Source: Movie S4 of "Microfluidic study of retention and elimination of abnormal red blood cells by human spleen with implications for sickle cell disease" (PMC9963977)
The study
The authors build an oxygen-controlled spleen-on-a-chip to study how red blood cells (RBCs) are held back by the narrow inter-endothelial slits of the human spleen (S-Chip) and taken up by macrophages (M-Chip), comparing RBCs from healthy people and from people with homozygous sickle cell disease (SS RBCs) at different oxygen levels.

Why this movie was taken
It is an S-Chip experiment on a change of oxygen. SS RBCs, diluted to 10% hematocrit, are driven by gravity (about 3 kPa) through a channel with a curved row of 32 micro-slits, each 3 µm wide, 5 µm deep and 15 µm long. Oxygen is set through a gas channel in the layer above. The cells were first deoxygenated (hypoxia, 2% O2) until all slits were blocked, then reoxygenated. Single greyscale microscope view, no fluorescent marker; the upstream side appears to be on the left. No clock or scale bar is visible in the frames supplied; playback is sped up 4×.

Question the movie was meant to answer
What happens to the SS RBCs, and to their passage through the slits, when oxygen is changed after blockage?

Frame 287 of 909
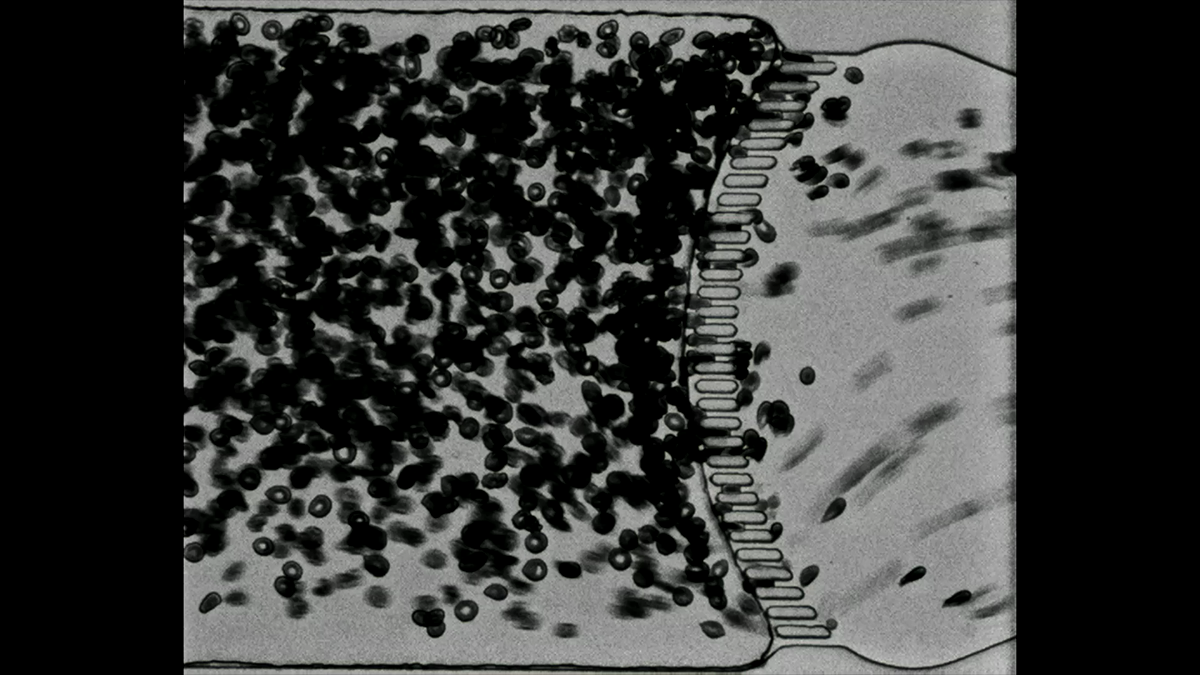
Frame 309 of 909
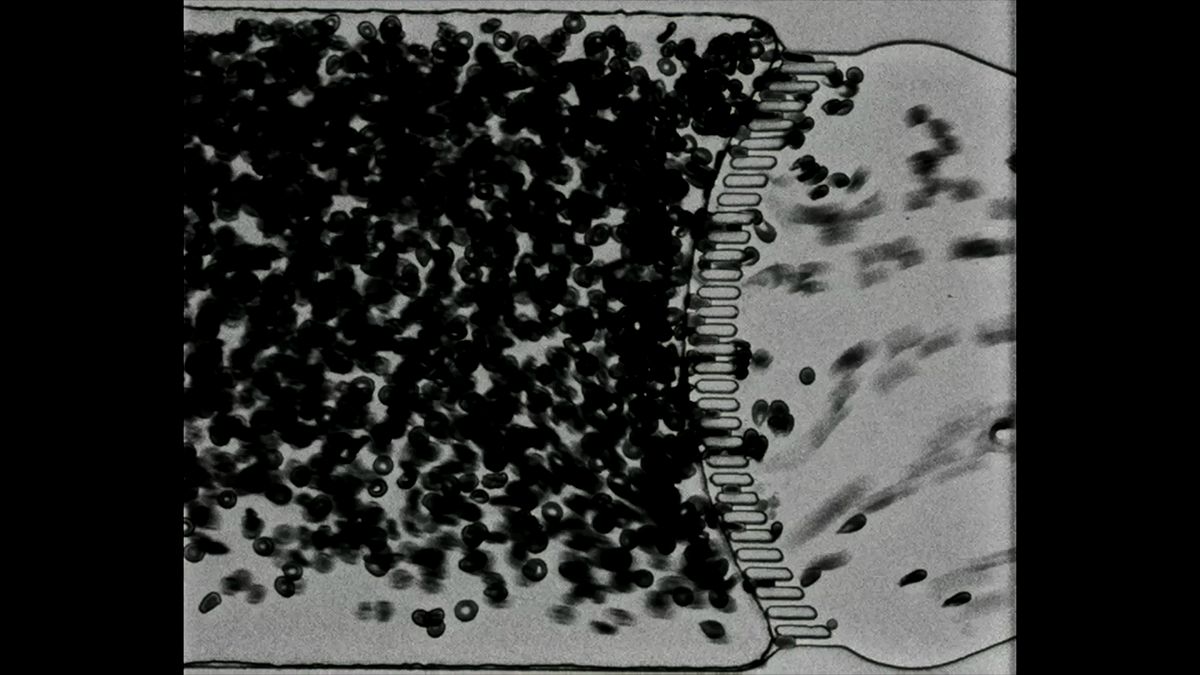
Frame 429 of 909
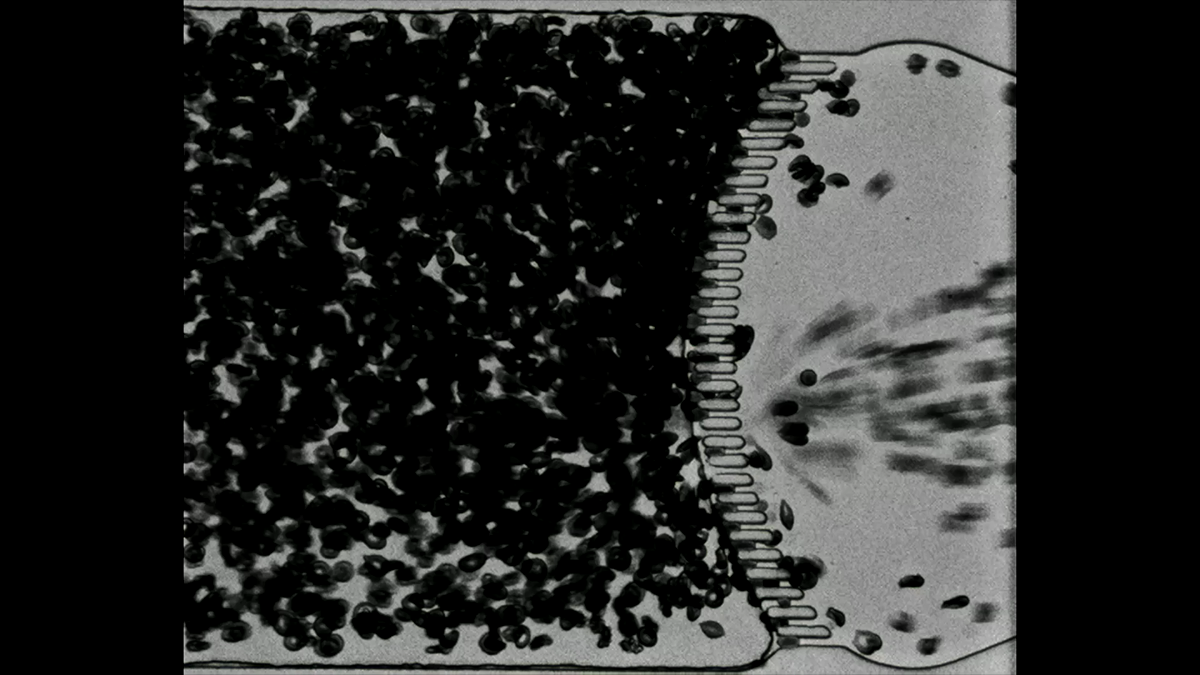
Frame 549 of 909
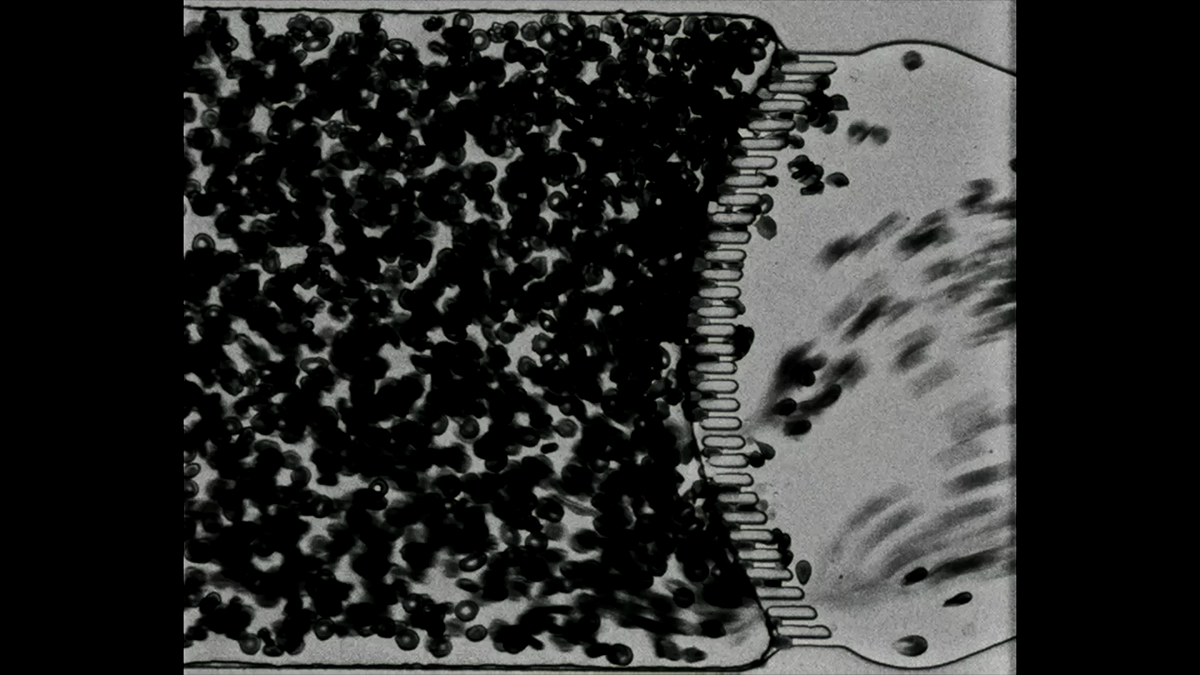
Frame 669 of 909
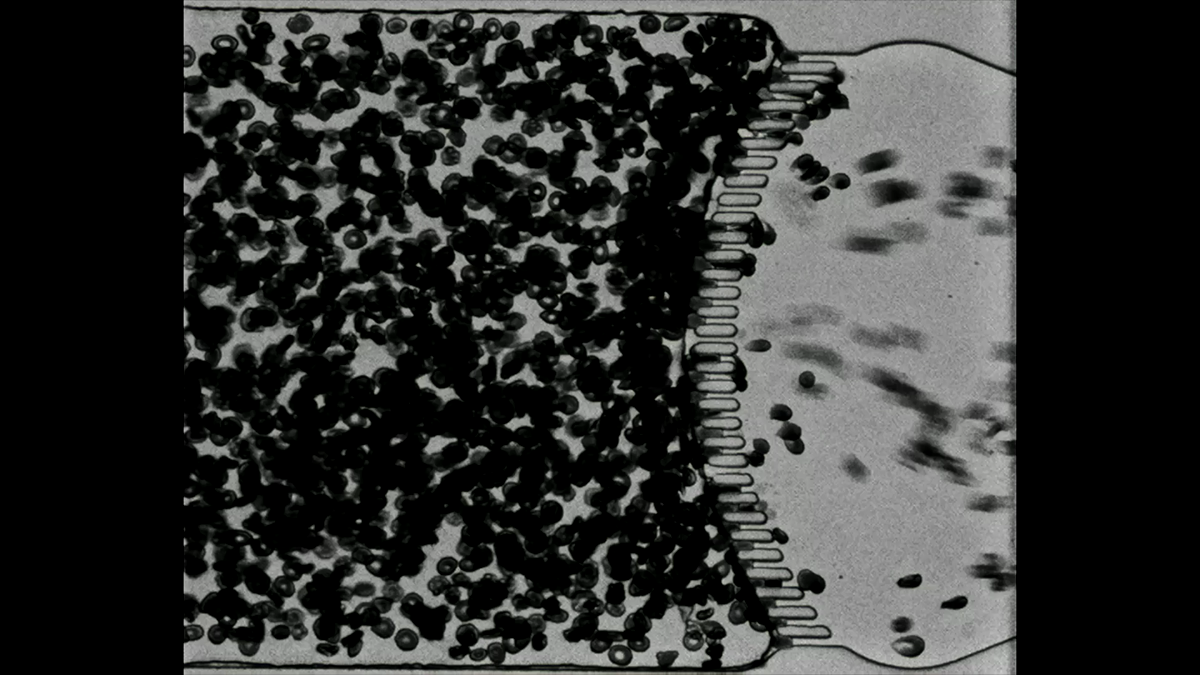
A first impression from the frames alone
Outflow angle switches with the activity of distant slits and could report hidden plasma flow. Seen: when the lowest slits are nearly silent (frames 429, 463) the middle burst spreads as a nearly straight fan. When the lowest slits discharge (frames 438, 541, 549, 566, 592) the middle stream bends toward the upper side. Established: at such low Reynolds number streamlines share space according to each slit's fluid flux. Inference: stream angle measures flux through slits that carry no visible cells, so silent upper slits that let streams bend into their space are probably nearly closed to fluid too, rather than merely short of cells.

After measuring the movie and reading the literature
Bending cell jets suggest plugged slits pass little fluid
In one movie of a model spleen filter, the jet of sickle cells from an open slit bends when distant slits also discharge, and the bending suggests that the upper, cell-plugged slits let through little plasma.

What is missing comes first. Only beads in the plasma could show directly what passes a silent slit, and none were used. The angle method also failed to detect upper discharge clearly in two later spans where it is visible. Everything below concerns one movie.

When oxygen returns, some slits reopen and most are plugged again. The first reader saw the jet from a middle slit leave nearly straight when the lowest slits were quiet and bend upward when they discharged. This is real. In distinct images the jet leaves at 7.7 ± 1.6 degrees in 5 quiet images and at 33.5 ± 4.2 in 15 discharging ones, without overlap. It follows an independent sign of discharge, blur upstream of the lowest slits (rho -0.81), and comes from the same slit in both states.

The cause is ordinary: slow streams share the chamber in proportion to their flux. A model of the traced chamber predicts 6.7 degrees for the middle slit alone, with nothing adjusted, and 33 degrees if the lowest slits take half of the flow. That half is a fit, not a measurement.

The bolder inference is that silent upper slits are nearly closed to plasma. The fitted upper share is zero in 14 of 15 images. Planted shares of 10-30% are recovered in synthetic data, so zero is not built in. Earlier in the same movie, with many slits reopened, the fit finds 25% (CI 15-35), and 17 of 22 images reach 15% or more, against 0 of 11 in the silent period. Cells near the upper wall are slow: the upper band carries about 5-8% of flux, with upper limits of 10-17%. In 10 of the top 11 slits a dark body fills at least 30% of the length. That these lodged cells do the sealing is inferred.

Against this, a uniform leak of about 10% is not excluded: 3 of 11 discharging images fit one of 10-25%, and planted leaks were sometimes missed. Residuals are 15-23 degrees, lower-jet angles are off by about 8, and the grouped fit loses the middle jet in 519-600. The switch did not replicate cleanly in S2.

In what I read, the source paper counts open slits and models complete blocking but does not report jet angle or leakage. Leaky clogs and interacting pores are known for rigid particles. What remains is a modest new case: a rough flow meter, and low inferred flux through re-plugged slits.

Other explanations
1) Small equal leaks above and below that cancel (25%). 10% top plus 10% bottom also gives 6.7 deg. A fit with leakage spread over all 32 slits gives 0 in 4 of 4 quiet images and in 8 of 11 discharging images; the other three give 0.10, 0.10 and 0.25. Planted uniform leaks of 10-20% in quiet images were sometimes recovered as 0 (2 of 12 runs), so a leak near 10% is not excluded.

2) Flux through y<230 px is larger than claimed (15%): that wider band carries 14-15%, with an upper limit of 39% in late images, though part of it is the middle jet.

3) A different source slit in the two states (under 5%): same exit peak; one slit shifts the prediction by about 4 deg.

4) Stuck clumps deflect the jet (5%): the same clumps are visible in both states.

5) Swings in overall flow (5%): pauses exist (609, 819), but slow-flow streamline shape does not depend on speed.

6) Duplicate frames: excluded by using distinct images.

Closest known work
Nearest opened: PMC6102238 (passages): ten parallel slits clogged by colloids at fixed pressure; a saturated clog is taken to pass fluid, and pores interact. Same question of leakage through clogs; it uses rigid particles and clog growth, not jet angle.
PMC9803713 (opened, passages): medium keeps filtering through particle clogs in parallel tapered channels; permeability from whole-device flow.
PMC8245545 (opened, passages): red cells in a spleen-slit chip; nothing on clogged-slit flow in the passages found.
PMC9963977 (source, opened, passages): same movie, open-slit counts only.
PMC7142492 (abstract opening only, not opened): stream interface position used as a blood-flow measure.
Left as new: reading relative slit flux from cell-jet angles in this chip, and low inferred flux through re-plugged upper slits in one movie.

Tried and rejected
Free 32-slit inversion: too noisy (rms 13-26 deg). Single-image scan: upper share at or below 0.05 in 33 of 38 images, above it in 421 (0.65), 445 (0.30), 437 (0.15), 467 and 617 (0.10); it also gave 0 in 625 and 633, where upper slits visibly discharge. Late upper-discharge controls were inconclusive, and in frames 300-400 the share was 0.35 with CI 0-0.45. S2: middle angle against bottom share rho -0.25 raw, -0.05 detrended; corner sharpness -0.31 detrended, the same sense as S4. S2 fit gives 0.45-0.6 upper share but zero for the middle slits, so not quantitative.

